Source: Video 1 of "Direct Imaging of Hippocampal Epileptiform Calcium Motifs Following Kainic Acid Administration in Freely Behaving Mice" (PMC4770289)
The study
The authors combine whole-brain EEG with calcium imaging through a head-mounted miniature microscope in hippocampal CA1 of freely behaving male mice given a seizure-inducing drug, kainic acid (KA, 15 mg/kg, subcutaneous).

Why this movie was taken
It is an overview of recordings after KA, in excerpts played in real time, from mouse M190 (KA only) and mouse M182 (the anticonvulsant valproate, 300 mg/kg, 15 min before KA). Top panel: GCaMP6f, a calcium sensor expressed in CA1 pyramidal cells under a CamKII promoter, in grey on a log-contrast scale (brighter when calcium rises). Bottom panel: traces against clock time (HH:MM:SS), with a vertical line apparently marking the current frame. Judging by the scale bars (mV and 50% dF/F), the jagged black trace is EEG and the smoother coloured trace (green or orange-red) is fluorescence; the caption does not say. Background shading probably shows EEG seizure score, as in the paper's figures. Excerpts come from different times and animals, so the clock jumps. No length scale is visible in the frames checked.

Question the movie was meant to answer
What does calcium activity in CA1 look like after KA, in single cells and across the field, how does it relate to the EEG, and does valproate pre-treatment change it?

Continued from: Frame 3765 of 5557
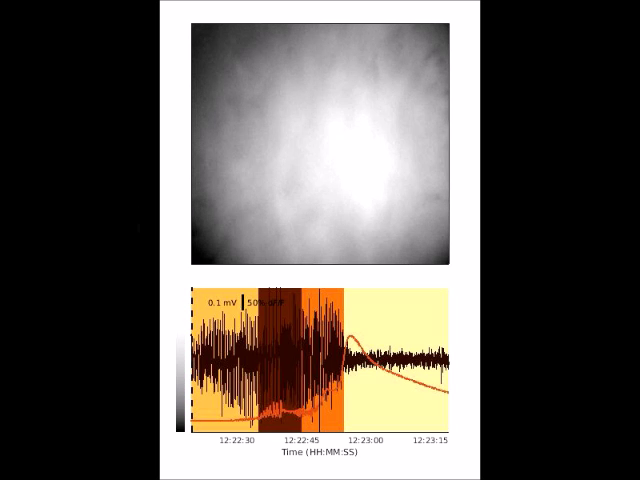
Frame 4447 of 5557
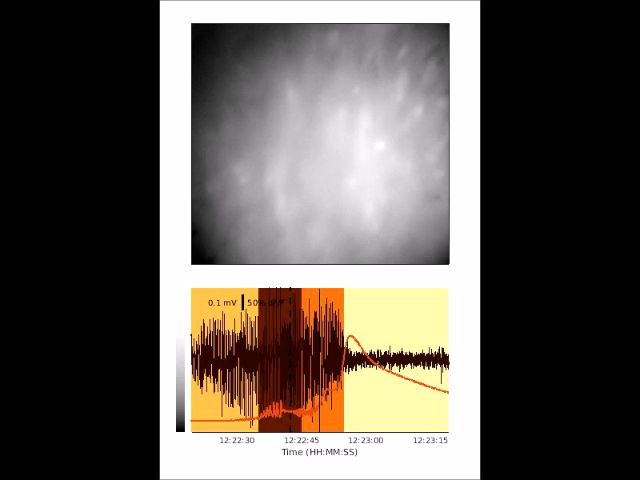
CA1 in valproate-pretreated M182 has moved from bystander to participant, and its calcium pulses now overlap instead of clearing. The GCaMP6f trace stays flat to about 12:22:29, creeps upward, then ripples strongly from about 12:22:35. Recruitment starts locally: an elongated patch beside the bright core emerges around 12:22:31–35, and more patches in the lower central territory join by 12:22:37. Similar territory lit up first in the previous seizure, suggesting a low-threshold group or a favoured input. Within the next few seconds some pulses light the lower territory and others the core above it, so successive moments engage different parts of CA1; sampling is too coarse to tell alternation from rapid spread within each pulse.

By 12:22:42 the ripple has narrowed around a plateau of roughly 30% while the EEG trace has become denser. Probably discharges are coming too fast for removal between them, though cells falling out of step would also flatten the pooled signal. The previous seizure instead slowed and cleared.

The compact soma seen in the previous seizure, in the same place, again becomes the brightest point of CA1 from about 12:22:40, and elongated patches stand out with it. That return supports heavy seizure loading of this cell more than fixed expression. The surroundings look darker only because each image is scaled to its brightest point. No front is visible yet.

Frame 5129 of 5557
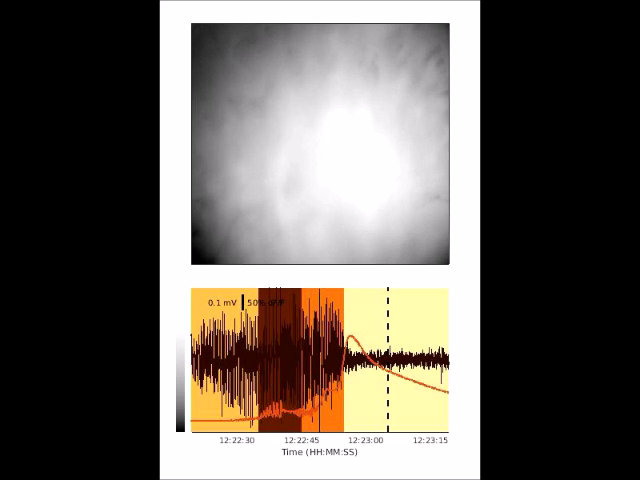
A wave of calcium has crossed CA1 in M182 and, with the EEG seizure over, the pyramidal cells are only slowly unloading it. Before it arrives, around 12:22:49, the lower central territory, recruited early before, lights up together for under a second and drops back; calcium then climbs to about 100%, with no front yet visible.

At about 12:22:53.4 a new bright region enters from the margin opposite that territory. Its leading edge advances steadily across the field and reaches the far margin by about 12:22:56, so the crossing takes roughly 2.5 s. The compact soma shows again ahead of the edge before being engulfed. The GCaMP6f trace climbs steeply as the front advances, partly because tissue is being added, and peaks near 260%. Large EEG spikes collapse at about 12:22:55, in mid-crossing.

This matches M190's wave in form: a single travelling front, late in the seizure, that does not start where recruitment began. Runaway depolarization passing from cell to cell, with potassium and glutamate as likely carriers, could push cells into depolarization block, silencing spikes while calcium keeps entering. The front seems quick for classical spreading depolarization, but without a scale or a slow-voltage recording an ictal wavefront cannot be excluded.

The bright core shrinks quickly at first, then barely changes as the trace eases to about 155% at 12:23:05. As in M190, EEG quiets well before CA1 recovers; valproate did not prevent this.

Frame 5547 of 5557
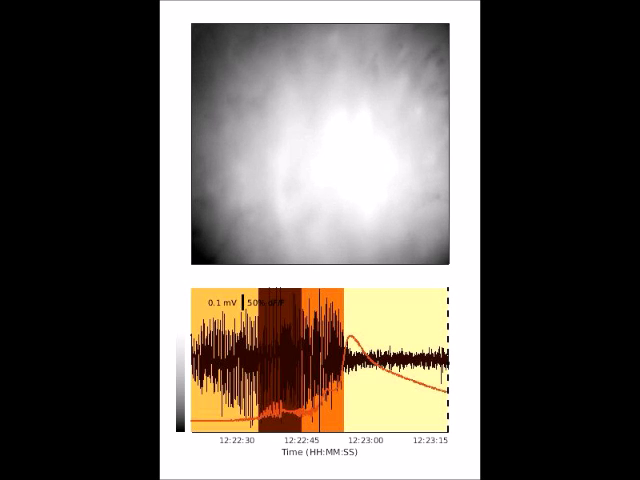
CA1 pyramidal cells in M182 keep removing the calcium left by the surge, but the movie ends before they recover. The field-wide GCaMP6f signal eases from about 155% to roughly 85–90% above baseline over these 14 s, about 5 points per second, against some 17 in the first few seconds after the peak. No new wave or flash interrupts the fall. The bright core draws in only a little as faint streaks of tissue re-emerge beside it.

The steady decline suggests that pumps, exchangers and mitochondria are gaining slowly on a very large load, probably as ion gradients and ATP are restored. M190's trace looked closer to a plateau, but that excerpt stopped earlier after its seizure.

EEG stays low, perhaps strengthening slightly. One sharp deflection near 12:23:17.5 brings no calcium rise: CA1 may still be refractory, or the discharge arose elsewhere. Valproate prevented neither the surge nor its long aftermath here; whether it made them rarer cannot be judged.

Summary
CA1 pyramidal cells admit calcium when they fire, and pumps and exchangers remove it. What matters after KA is whether bursts leave time for removal. In M190, calcium left baseline a few seconds after EEG spiking built up, stacked to roughly 40% by 10:55:00, then surged as a bright front crossed CA1 between about 10:55:03 and 10:55:07. It peaked near 190% at 10:55:07 as EEG spikes ended, and remained about 95% above baseline at 10:55:27. By 11:17:09–11:17:34 the same mouse showed population bursts about every three seconds, each returning to a stable floor.

In valproate-pretreated M182, early EEG spikes recruited no detectable CA1 calcium until 12:20:21.4. Pulses then stacked to 30–35%, slowed to one per second and cleared by 12:20:47. In the next seizure, recruitment began around 12:22:31, overlapping pulses raised calcium to about 100%, and a front then crossed CA1 from 12:22:53 to 12:22:56. Calcium peaked at about 260% just after large EEG spiking collapsed, and was still 85–90% at 12:23:19. Probably, recurrent excitation outran inhibition, and disturbed ion gradients sustained the surges.

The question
The movie answers this partly. Across the field, CA1 shows slow flashes, rapid overlapping pulses, gradual build-up and large, lasting waves that travel across the tissue in both mice (1521, 5129). M190's flashes are paired with EEG spikes (frames 1807–2467), but EEG spiking can precede CA1 recruitment (2808, 3765), and calcium outlasts EEG seizure activity (1642, 5547). Single cells are poorly resolved: a few somata and processes lead the build-up in M190 (839), others stand out only between flashes (2467), and one soma in M182 becomes the brightest point in each of two seizures (3501, 4447). Neuropil glow and a display scaled image by image hide most firing. Valproate prevented neither flashing nor a wave (3501, 5129). Whether it changed their frequency, size or timing cannot be judged from two mice and selected excerpts.

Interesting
First, M182's EEG spiked for seconds before CA1 calcium rose. CA1 may be held below threshold by feedforward inhibition, or the spikes may arise elsewhere. The delay is clear; its cause is not. Local CA1 and CA3 electrodes, with interneuron silencing, would test this.

Second, in both mice a calcium front crossed CA1 in about 2.5–4 s as the EEG seizure ended, and the load persisted afterwards. Spreading depolarization ends kainate seizures in the mouse hippocampus in other work (PMC8044138), and could do so here through depolarization block. I am confident of the fronts and of the persistence, and unsure of the mechanism: if the field is near 0.6 mm, as in a similar CA1 recording (PMC4221229), these fronts outpace the 4.5–6 mm/min of cortical spreading depression (PMC10884165). DC-coupled and potassium-sensitive recordings, with a known length scale, would test it.

Third, M182's two seizures, about 95 seconds apart, ended differently: separated bursts cleared, while dense pulses preceded a wave. Clearance time may set the threshold, or the first seizure may prime the second. Two events make this only suggestive. One could compare many seizures per mouse, then optogenetically impose different burst intervals and measure wave probability.

